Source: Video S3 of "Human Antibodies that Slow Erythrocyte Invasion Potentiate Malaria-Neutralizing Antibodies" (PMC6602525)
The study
The authors isolated monoclonal antibodies from volunteers given a PfRH5-based vaccine, mapped where each binds, and tested what they do to Plasmodium falciparum blood stages. PfRH5 is a protein of the merozoite, the form that enters red blood cells, and binds basigin on the red cell.

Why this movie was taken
It is one of a set of live recordings comparing antibodies; others used a different PfRH5 antibody, R5.011, or a control antibody against Ebolavirus. Here synchronous 3D7 parasites in human red cells were filmed with 500 µg/mL of the PfRH5 antibody R5.016. Late schizonts that looked ready to rupture were chosen for filming. Single panel, transmitted light in grey, no fluorescent marker, 63x objective, 37°C. Arrows were added by the authors to point out events. The printed clock runs from 0 to about 3 min (426 frames, about 0.4 s apart on average; the methods state 4 frames per second). No scale bar is visible.

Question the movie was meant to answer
How do merozoites and red blood cells interact when R5.016 is present, and what is the outcome?

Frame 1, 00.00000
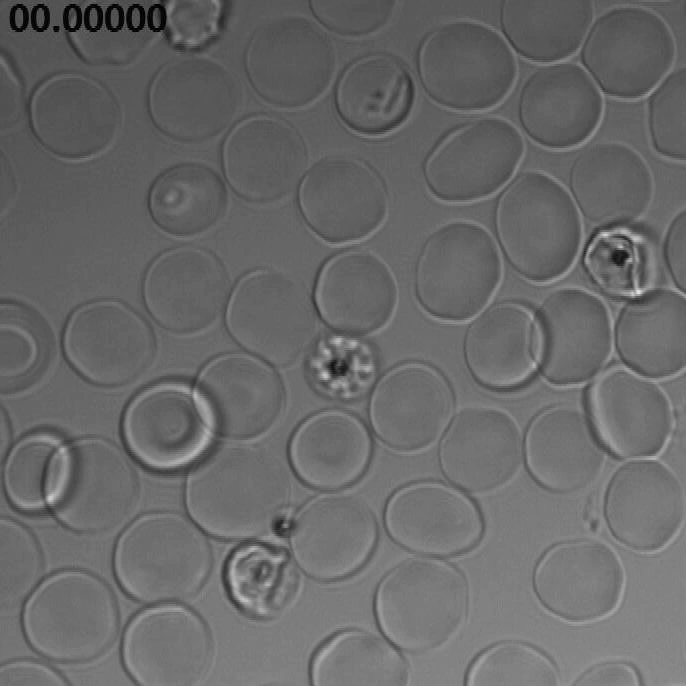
A mature schizont of *Plasmodium falciparum* sits at the end of its roughly two-day cycle, surrounded by the uninfected red cells its daughters would invade. It has divided into many merozoites, seen as bright grains packed around a single dark clump of haemozoin, the crystal left from digested haemoglobin. The host cell is now a small, round body with a thin rim that still holds them, so egress has not begun. Neighbouring red cells are smooth and undistorted, touching the schizont or within a cell's width. Other cells with coarse internal structure or dark pigment are probably also infected, but they lack this clear segmentation.

From other work, egress ruptures the vacuole and host membranes within seconds. A released merozoite, which survives only minutes, attaches to a red cell, deforms it, and turns its apex to the surface. PfRH5, secreted apically, then binds basigin, a step needed before the tight junction forms and the actomyosin motor drives entry; the red cell often turns spiky afterwards.

R5.016 is already in the medium but probably cannot reach merozoites inside an intact schizont. The test starts at rupture: do merozoites still attach and deform red cells, and does any get in?

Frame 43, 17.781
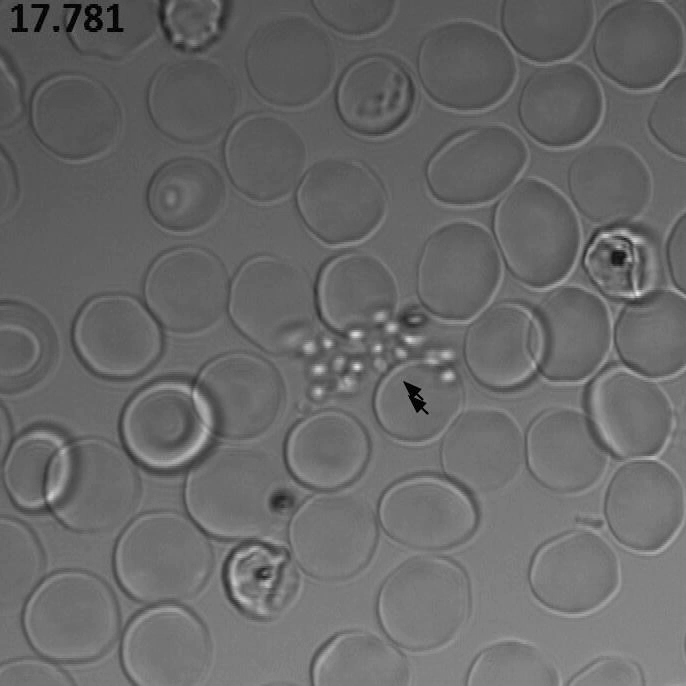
The schizont has ruptured and its merozoites have already contacted and strongly deformed a red cell, so R5.016 has prevented neither step. Egress is staged but fast: at 2.9 s one merozoite lies over the red cell beside the still-packed schizont, several follow through the same side by 3.4 s, and by about 4-5 s the rest have spread out. In other recordings, swollen schizonts eject one or a few merozoites through a small opening before the host membrane curls back and disperses the others; that probably happened here. The haemozoin drifts off among the daughters, presumably in the residual body. Another merozoite reaches a second red cell, below the swarm, by about 7-8 s.

From 9.7 s, at the authors' arrow, the first red cell folds inward where merozoites touch it. The fold is deepest at about 11-12.7 s, shrinks toward the upper edge from 13.5 s, and the outline is nearly round by 16.5-18 s. Such strong, reversible deformation probably reflects adhesion plus the merozoite's actomyosin motor. In untreated cultures it comes before the PfRH5-basigin step, and most merozoites that go on to invade deform their host strongly (PMC4344246), so this was a serious attempt. No merozoite has visibly entered, but it is too early to call invasion blocked.

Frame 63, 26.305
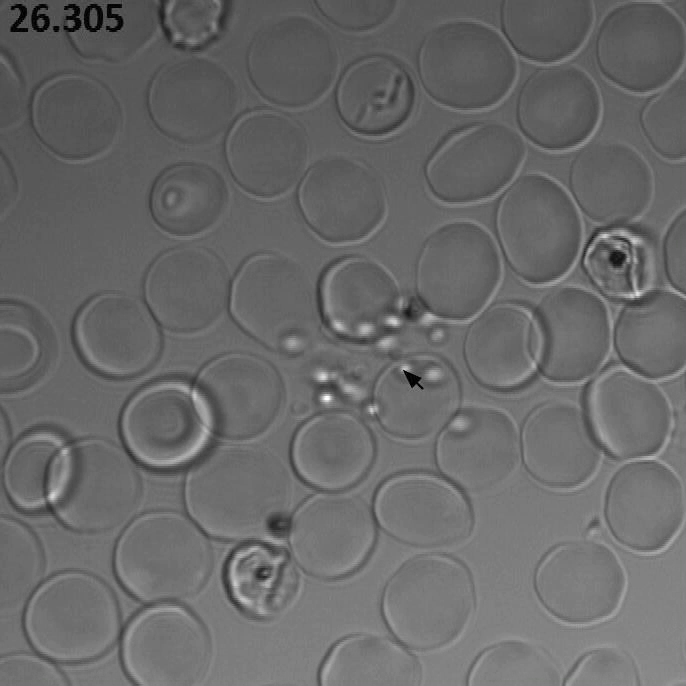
The freed merozoites are now testing several red cells at once, and R5.016 is not keeping them off the surface. The loose swarm has split: some line the near edge of the red cell beside the haemozoin, whose lower rim looks slightly uneven, while others touch the arrowed cell or remain free between cells. Most have travelled less than a red cell's width in 8.5 s, so adhesion to cells or leftover schizont debris may be holding them back.

One merozoite appears to cross the face of the arrowed cell between about 22 and 25 s, reaching the next red cell by 26 s. Motor-driven gliding or passive drift could explain this; either way, that contact was not stable. The arrowed cell stays nearly round, without repeating its earlier buckling, even with merozoites at its edge and over its face. Overlap in projection is not entry, and no merozoite visibly sinks in. Contact continues, but whether R5.016 is stopping the step after deformation cannot be judged yet.

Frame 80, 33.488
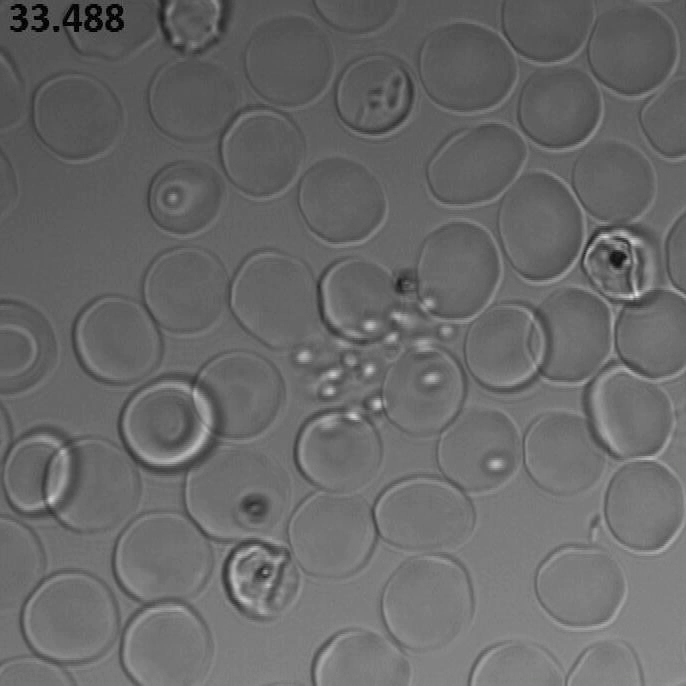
The merozoites keep making contact with red cells, but none visibly commits to one. The merozoite that had reached the neighbour of the arrowed cell wanders over that cell's face: it is central by about 27.6 s, near the far side by 32 s, then shifts back slightly. Another stays within the arrowed cell's outline but also changes position. A parasite fixed at a tight junction should stay at one spot and sink in, so these look like loose, mobile contacts, through weak adhesion with gliding or simply drift above the cell.

From about 29.7 s, merozoites also gather at the rim of the red cell below the swarm. None of these cells repeats the strong buckling seen near 12 s, and none turns spiky. Calm outlines suggest weak or poorly oriented contacts now, whether through waning motor activity or chance. This fits R5.016 acting after attachment, but 33 s is too early to call a block, and many uncommitted merozoites would be expected even without antibody.

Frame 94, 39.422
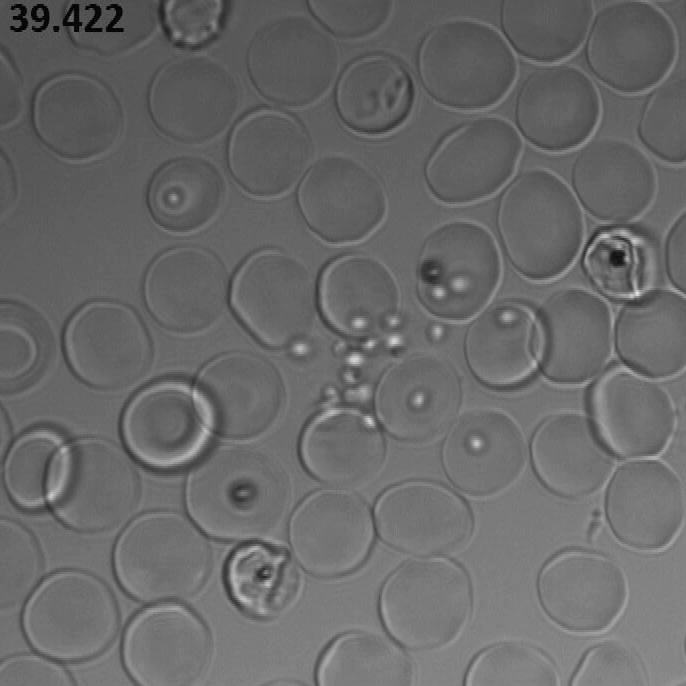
Merozoites still engage red cells, but the response is now local, slight and brief. At the authors' arrow, which has marked this edge of the same cell since about 18 s, a small ring-like body lies against the membrane from about 34 to 36.5 s and the edge there seems to draw out toward it; by about 37-38 s the cell looks round again. This is far weaker than the folding near 12 s. It is probably a merozoite at another depth gripping and then slackening, though a tilt of the cell could look similar.

Meanwhile the daughters are reaching more cells. The haemozoin, presumably in its residual body, moves over the face of an adjacent red cell with two merozoites beside it, and another merozoite passes from the rim of the next cell onto its face. The two merozoites already over cells shift toward the cell centres, still moving rather than fixed to one spot as a tight junction would hold them. None visibly enters, and no cell turns spiky.

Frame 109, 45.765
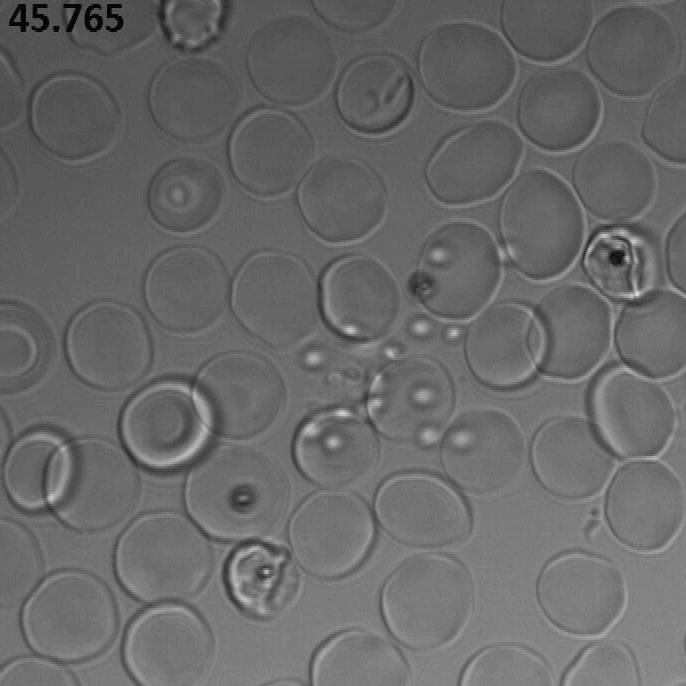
The merozoites leave the swarm and spread over the nearest red cells, so with R5.016 present they still find and touch host surface. From about 42 s several gather along the near edge of the arrowed cell, whose outline there becomes darker and slightly uneven by 44-46 s. That is probably light wrapping or tugging by attached parasites, well short of the folding near 12 s. By 43.6 s another lies over the red cell below the swarm.

Faint streaks and ring-like bodies remain where the swarm was. They could be merozoites at another depth or remnants of the schizont membranes. The haemozoin slips to the edge of its red cell as a merozoite separates from it, so the two are not firmly joined.

Contacts remain changeable. The merozoite over the arrowed cell's neighbour leaves the centre for the near rim between 43.6 and 45 s. The one over the arrowed cell stays roughly central but defocuses, which could be a change in height. I see no clear entry and no spiky cell.

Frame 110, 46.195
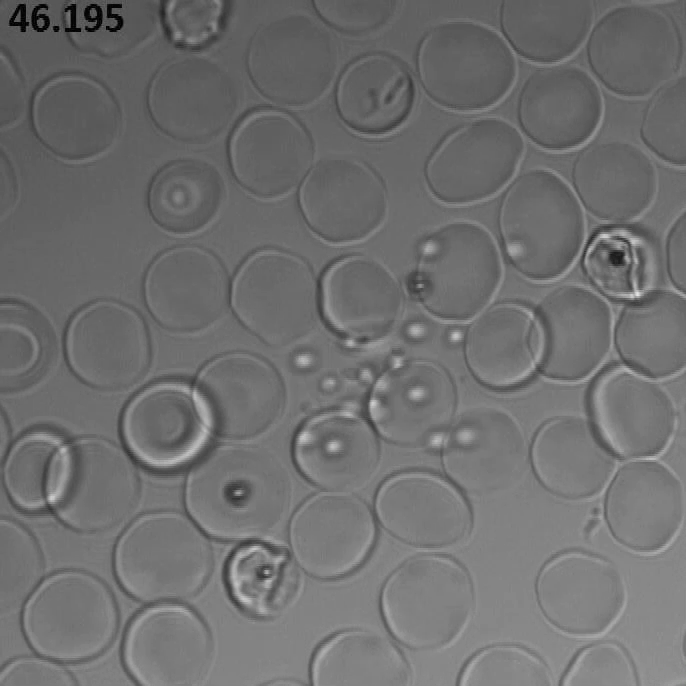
The merozoites keep gripping and shifting at red cell edges, with no sign of entry in this 0.43 s. The clearest host response is in the red cell on the opposite side of the swarm from the arrowed cell. A merozoite that overlapped its rim now lies at or just outside it, and the adjoining membrane looks darker, flatter and faintly creased. Probably the parasite is tugging or letting go, though tilting of the cell could look similar.

The arrowed cell's near edge stays dark with merozoites along it, so that contact persists without strong buckling. Merozoites over the faces of this cell and the one below the swarm barely move.

Two distinct grains now appear among the faint material left by the swarm, so at least some of it was merozoites out of focus. The merozoite beside the haemozoin slips toward its cell's rim, another changeable contact.

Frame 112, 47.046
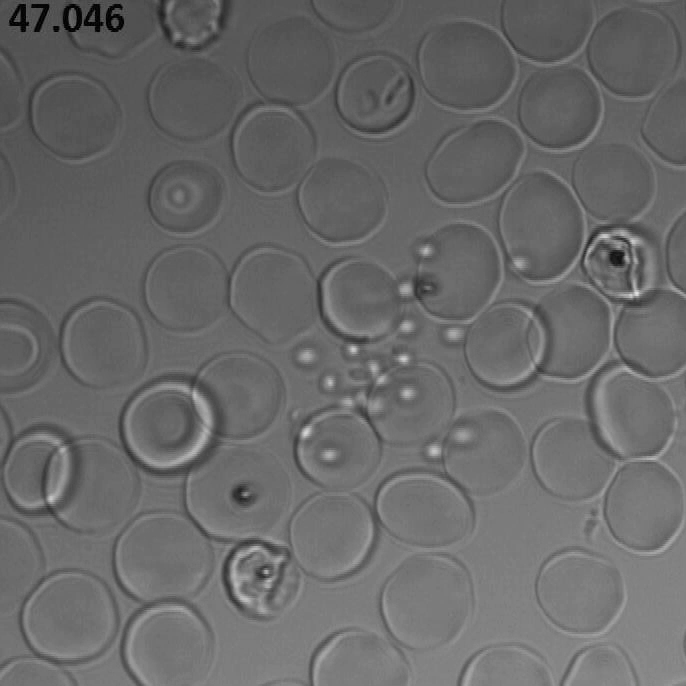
The red cell across the swarm from the arrowed cell is tugged and then recovers within a second, so a merozoite can still deform its host in R5.016 but does not keep its hold. At 46.6 s the flattened lower rim is still creased, with bright grains along the fold. By 47.0 s the crease has gone, the outline is smooth and round, and a merozoite sits clear of the membrane. That quick recovery favours a brief grip and release over slow tilting of the cell. The red cell's spectrin-supported membrane probably sprang back once the pull ended; a parasite anchored by a tight junction would have stayed.

Another merozoite comes into focus between this cell and the haemozoin, possibly after leaving the same rim, though I cannot trace its path. Merozoites remain along the arrowed cell's near edge, and the one over its face shifts slightly toward the swarm, so it still looks uncommitted. I see no entry and no spiky cell.

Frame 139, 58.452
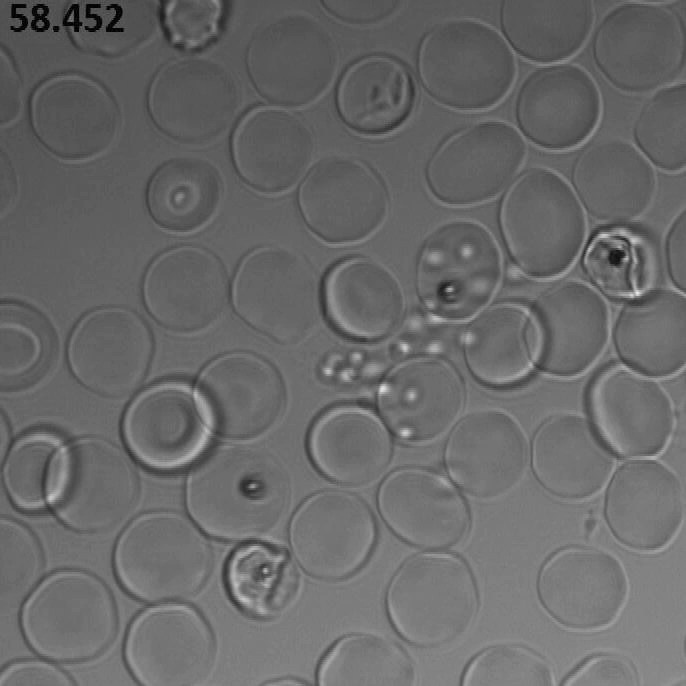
The merozoites are exchanging hosts: the contacts are reversible, and some red cells lose their parasites while others gain them. The cell across the swarm is tugged a second time: a dark crease runs into its face from the rim at about 48.8-49.6 s, where a merozoite touches the edge, and is gone by about 50 s. A defocused parasite beneath could add to that shading. The red cell below the swarm has one merozoite over its face until about 49 s, then two shift across its upper part and blur; its rim looks briefly creased near 55 s, and by 58 s it is smooth with none visible. The arrowed cell's neighbour is also cleared. Defocus could hide a parasite, but the clean recovery makes detachment likelier than entry.

Meanwhile several merozoites collect over the red cell bearing the haemozoin, which moves back inward from the edge, yet this crowded cell keeps its shape. The passive crystal's movement suggests that drift accounts for some of the traffic.

One merozoite remains roughly central over the arrowed cell, wobbling without sinking in. By 57-58 s, other daughters form a loose cluster off the red cells; antibody cross-linking is possible but untested here. At nearly a minute, no entry or spiking is apparent.

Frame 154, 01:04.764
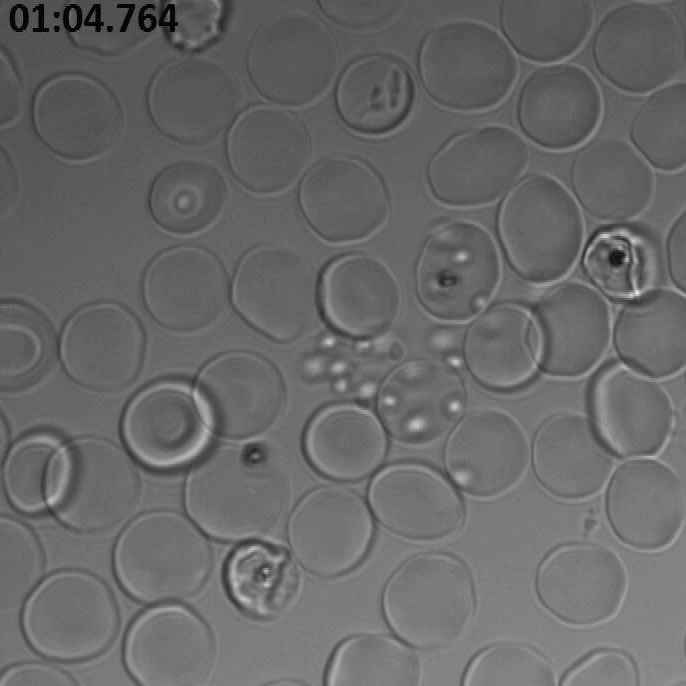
The merozoites concentrate on the arrowed cell, but they still move about on it instead of committing. Its long-lasting central merozoite holds its place until about 60.5 s, then slides toward the swarm-side edge over the next four seconds, covering about a quarter of the cell's width. Two more arrive: one crosses the lower rim from outside at about 58 s and moves to the far side, another slips in from the swarm side at about 62 s. With others near the upper rim, about five overlap the cell or its edge by 64.8 s. The steady loss of position weighs against a tight junction. The crowded cell's lower rim looks uneven near 62.7 s and smoother afterwards, probably from slight tugging, with no deep buckling.

The loose cluster spreads toward the cell across the swarm and the one below it, so any debris or antibody linking its members is weak. On the near side, a blurred merozoite passes from the edge of the adjoining oval cell, through the gap, to the rim of the arrowed cell's neighbour by about 62-63 s, so that cell is visited again after being cleared.

A separate pigment body also drifts to the edge of a distant red cell, so movement alone does not prove motility. I see no entry or new spiking with R5.016 present.

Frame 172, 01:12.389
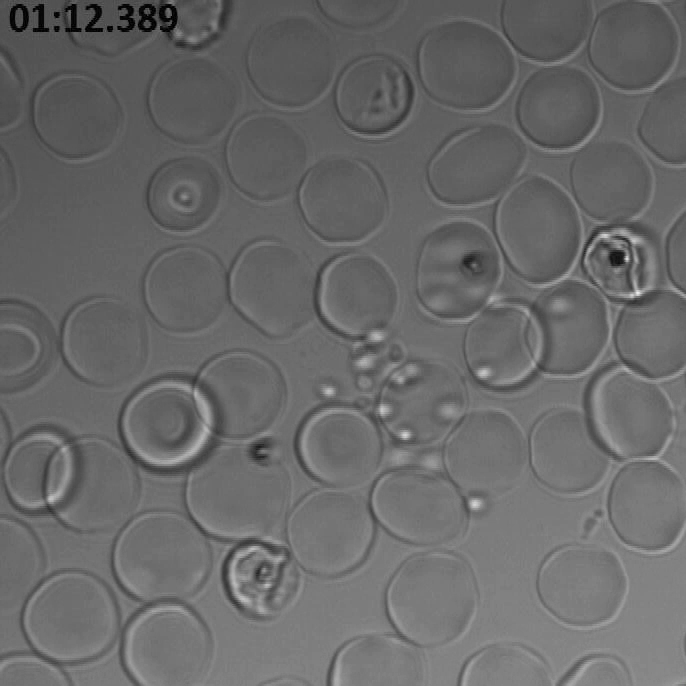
Merozoites are letting go of red cells as readily as they reach them, without leaving a deformed or spiky host behind. The clearest case is on the arrowed cell's neighbour: its merozoite moves inward from the lower rim until about 68.6 s, then lies at or beyond the edge by 69.9 s and stays in the gap outside, while the cell remains smooth. Its reappearance outside rules out entry for this parasite.

Another merozoite reaches the red cell beyond the arrowed cell and shifts along its edge toward the lower rim by 72.4 s. Gliding or rolling on weak adhesins could do this, but so could drift. Others leave the arrowed cell's lower side and blur in the gap below, while several still overlap its rim. Merozoites over the haemozoin-bearing cell defocus, so their fate is unclear.

In other recordings without inhibitor, entry often occurs within the first minute or two after egress. The lack of visible commitment is therefore increasingly consistent with R5.016 blocking a step after attachment, though this movie alone cannot show that.

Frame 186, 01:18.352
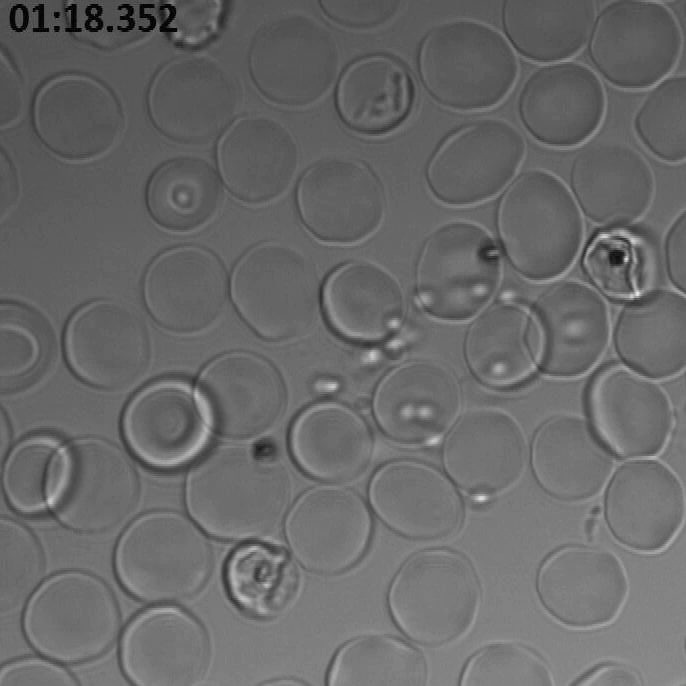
The merozoites keep breaking and remaking contact, so their hold on red cells in R5.016 still looks reversible. The one that left the arrowed cell's neighbour drifts clear until about 74.5 s, then returns to touch that cell's lower rim by 78.4 s. It can still meet a host after a failed contact, by gliding, diffusion or flow.

The arrowed cell loses much of its crowd. One merozoite crosses its far rim into the gap at about 74.5-75.4 s and fades. Two others shift inward, ending side by side over its face, while another sits at the rim facing the neighbour. The cell stays round, so crowding alone does not trigger buckling.

Several loose grains gather at the lower rim of the cell across the swarm, where one now overlaps the edge. Merozoites over the haemozoin-bearing cell sharpen again, so their earlier blurring was probably a change of height, not entry. I see no clear entry or new spiking.

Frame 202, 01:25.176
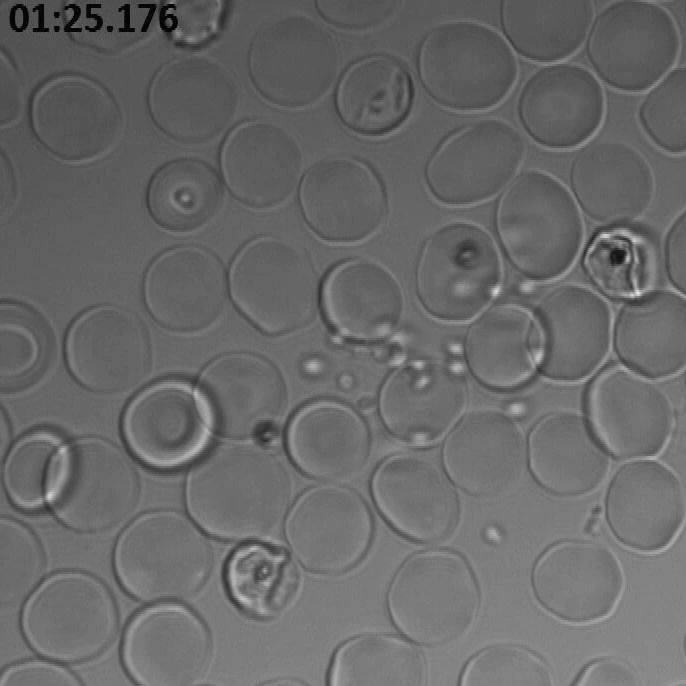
The merozoites are coming off red cells and off each other, so neither host contact nor clumping in R5.016 holds firmly. The one on the arrowed cell's neighbour detaches by about 79.6 s, touches the edge of the adjoining oval cell and drifts into open medium, leaving both smooth. By 85.2 s it has moved about a third of a red cell's width in five seconds, in small back-and-forth steps, which diffusion alone can explain.

On the arrowed cell, the pair separates: one crosses to the rim and probably leaves, while the other stays near the centre until about 83 s and then shifts toward the swarm-side edge. A third slips off the lower rim and later touches it again. The cell beyond also loses its merozoite, and two now float in the gap.

A free pair splits by 80.5 s and the cluster below the cell across the swarm loosens, which argues against strong antibody cross-linking. That cell's lower rim looks flattened and creased, probably by grains still attached. No entry or new spiking is visible.

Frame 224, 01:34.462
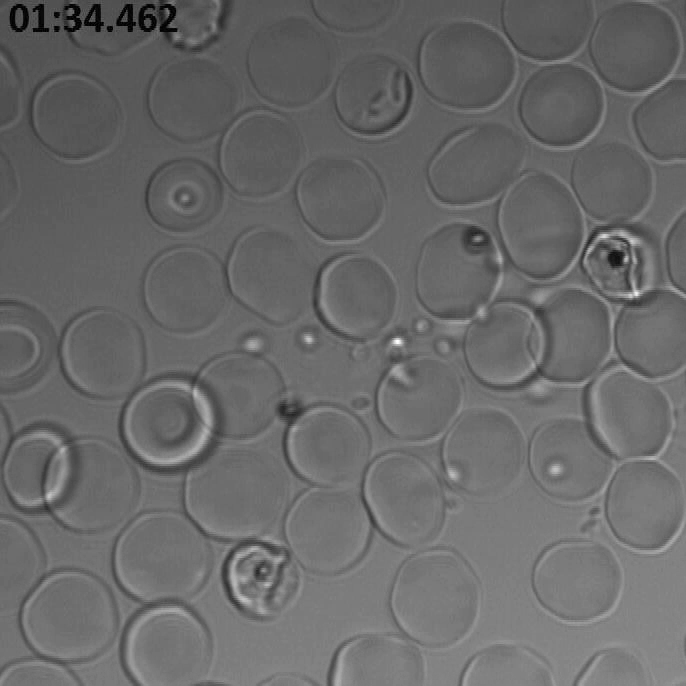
The merozoites keep passing from host to host in R5.016. On the arrowed cell, two move inward from the swarm-side rim and lie side by side over its face from about 90 to 93 s. By 94.5 s neither is there. A wedge-like streak marks that rim with a bright grain just outside; it is probably one of the pair tilted or out of focus, since the outline around it is not displaced.

The freely drifting merozoite fades to a small dark disc at about 87-88 s, brightens again and meets the rim of the oval red cell by about 91 s. There it dims to a small ring-like body and stays to the end of this interval. Its changes show that such bodies can be merozoites at another depth, probably sinking toward the coverslip.

The merozoite at the arrowed cell's lower rim apparently leaves by 91.5 s, brushes the oval cell and reaches the neighbour's rim by 94.5 s, if these are all the same parasite. Another reaches a more distant red cell by 90 s and shifts inward over its smooth face; its fate is open.

The flattened cell across the swarm rounds up again as its grains separate, so that deformation was also reversible. Free merozoites still drift into fresh contacts, making lack of host access an unlikely explanation for the absence of visible entry. No spiking is apparent.

